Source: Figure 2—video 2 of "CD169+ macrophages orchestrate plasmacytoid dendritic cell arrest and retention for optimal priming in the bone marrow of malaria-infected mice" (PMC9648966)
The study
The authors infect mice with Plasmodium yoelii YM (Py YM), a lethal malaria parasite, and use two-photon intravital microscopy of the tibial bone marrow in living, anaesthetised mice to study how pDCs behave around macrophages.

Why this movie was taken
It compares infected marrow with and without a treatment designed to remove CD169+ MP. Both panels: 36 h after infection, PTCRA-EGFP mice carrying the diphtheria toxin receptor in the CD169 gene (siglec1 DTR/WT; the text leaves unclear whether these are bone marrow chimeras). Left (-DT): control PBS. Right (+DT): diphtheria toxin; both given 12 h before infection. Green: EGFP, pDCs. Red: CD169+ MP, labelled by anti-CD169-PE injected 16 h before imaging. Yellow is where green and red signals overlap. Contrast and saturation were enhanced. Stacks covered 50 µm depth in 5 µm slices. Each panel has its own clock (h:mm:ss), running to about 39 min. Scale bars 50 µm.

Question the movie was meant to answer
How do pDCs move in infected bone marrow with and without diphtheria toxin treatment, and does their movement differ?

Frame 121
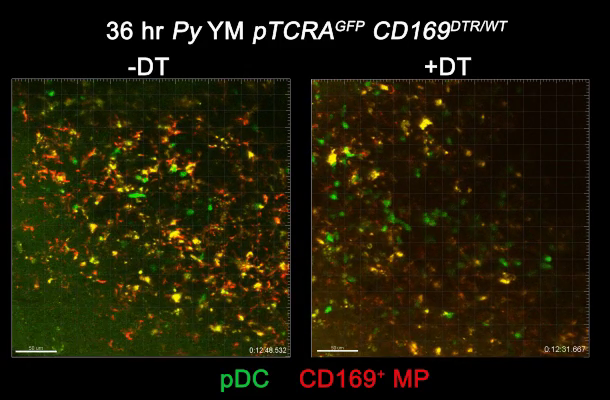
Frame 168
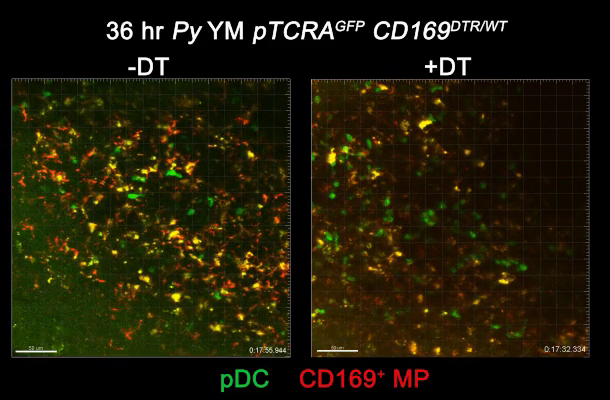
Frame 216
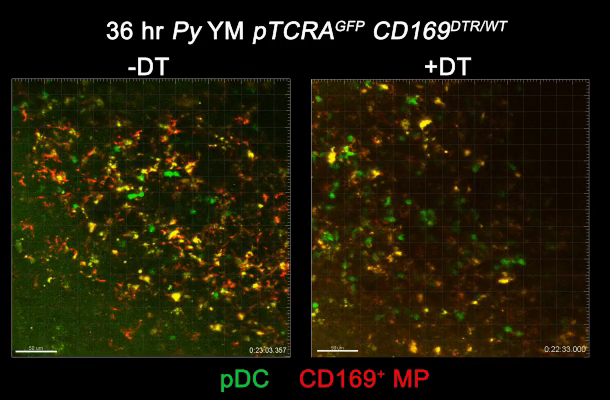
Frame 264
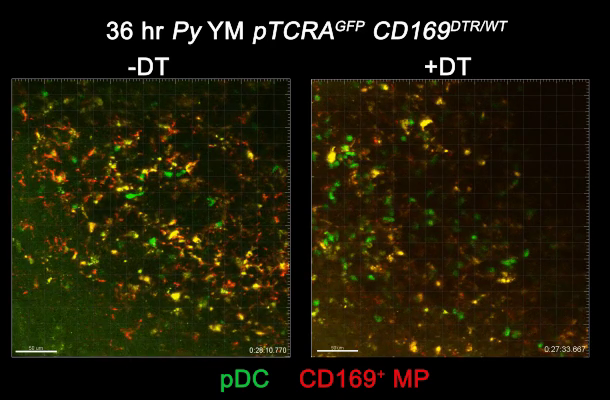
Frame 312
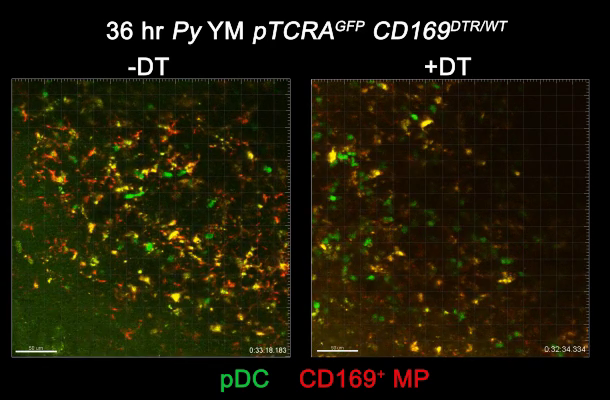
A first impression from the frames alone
PDCs ring an unlabelled core about one large cell wide after macrophage depletion. Seen: several EGFP+ pDCs gather in dim tissue and form a ring with a dark centre, roughly 20 µm across, that holds for over 5 min and opens by about frame 264. No strong PE signal fills the centre. Known: other work reports that marrow pDCs survey megakaryocytes, which are large enough to fill such a gap. Inference: without CD169+ macrophages, pDCs may redistribute to another unlabelled partner, such as a megakaryocyte, an infected or dying cell, or a small vessel in cross-section. Chance crowding is the main alternative.

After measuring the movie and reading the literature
Passing immune-cell huddle; no hidden partner shown
In one spot of marrow treated to remove macrophages, three or four interferon-producing immune cells bunch into an open C for about 13 minutes, longer than chance overlap usually gives, but the gap is only about 7 µm wide and nothing shows what, if anything, they gather around.

What cannot be settled comes first. The published movie is a projection with no megakaryocyte, vessel or parasite label, and there is no second toxin-treated movie. Contact in depth, the partner's identity and any effect of depletion are untested.

One group in one toxin-treated field is real as an image. Three or four pDCs collect over frames 75-111, form a C open to the right, merge at 177-195 and loosen at 237-249. The shape holds, with brief dips, from frame 105 to 234, about 13 minutes. Some of its appearance may be tissue coming into focus.

The claimed core, dark and one large cell wide, is not there. The reader's 20 µm is the outer size; the gap is about 7 µm and carries half the rim's green signal. Megakaryocytes in the published pDC-contact work were scored as over 15 µm.

Is it chance? The evidence is split. Ring-like shapes are no commoner than in randomised images: 1.43 against 1.45 per frame in the dim centre. But this one lasts: 27 of 62 sampled time points, a value reached by 2 of 100 movies with shuffled tracks. The test was post hoc and its null somewhat too easy to beat. Long-lived sites also occur in macrophage-rich areas, at 32 of 62 in the untreated panel and 44 of 62 at the left of the treated one, with chance fractions of 0.09 and 0.075. So duration is not special to depletion.

Is there a residual macrophage at the site? Also split. Fixed red-yellow spots lie at the base and mouth and stay after the cells loosen. Yet the neighbourhood is no redder than random pDC-dense positions (54% at least as red), and the centre is ordinary. An author response image bearing the clock of frame 168 marks a yellow object, matching the bright crescent in this panel, as autofluorescence. Red-yellow signal here is therefore weak evidence for CD169.

The best reading, inferred, is a brief pDC cluster with no identified partner (45%). A residual macrophage or debris (25%), chance overlap (20%) and an unlabelled partner (10%) remain.

Clusters of pDCs around CD169+ macrophages in this infection were published in 2016 and quantified in the source paper for other genotypes; self-adhesive pDC clusters are known from culture. What remains is one example in a toxin-treated field. The paper plots motility after toxin, not clusters. Raw z-slices and several treated mice would be needed to make more of it.

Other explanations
1. Cluster on a residual CD169+ macrophage or its debris: about 25%. For: fixed red-yellow base and mouth spots; incomplete depletion by flow (F4/80hi 3.70 to 0.85%, CD169hi 7.48 to 1.18%, example plots); published pDC clustering around these cells. Against: no redder than random sites; Author response image 1, with the same clock 0:17:32.334 and a matching crescent object as frame 168, marks that yellow object as red autofluorescence, so red-yellow signal in this panel need not be PE.
2. Chance crowding or projection: about 20%. For: snapshot frequency equals chance; 50 µm stack collapsed to 2D. Against: persistence, 2 of 100. A first neighbour count was inconclusive (5.1 vs 3.1, null range 0-10).
3. Unlabelled partner (megakaryocyte, dying or infected cell, vessel): about 10%. For: pDC-megakaryocyte contacts exist in marrow; no distinctive red object is required at the site. Against: megakaryocytes there are scored as over 15 µm and this gap is about 7 µm; the gap is not dark; it closes at 177-195; no marker. A smaller dying or infected cell is not excluded.
4. Focus change: contributes, but does not explain cells seen entering and leaving.

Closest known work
Nearest: PMC5085251 (opened): pDCs arrest and cluster with CD169+ macrophages in Py-infected marrow, and PE+ debris increases. Same reporter and infection; differs in having no DT-depleted imaging in the passages read.
PMC9648966 (source, opened): clusters around CD169+ MP, quantified in WT and Sting1Gt/Gt, not after DT.
PMC5693993 (opened): TLR7-driven self-adhesive pDC clusters, mainly cultured cells.
PMC11254756 (opened): pDCs contact labelled megakaryocytes; here nothing marks one.
Left as new: only that one brief cluster is visible in a DT-treated field, without an identified partner.

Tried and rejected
Closed ring (a C). Megakaryocyte-sized dark core (gap about 7 µm). Lateral drift. More rings than chance. My own earlier preference for a residual PE+ macrophage as the core: lowered after the red-association test and Author response image 1. Simple chance crowding as sufficient: lowered after the persistence test. A global red-on-green slope of 0.38 was not used as bleed-through because its pixels were selected on G-R; if it were right, the base's red would be mostly spill-over. A check stopped on a coding error and was rerun as a check.

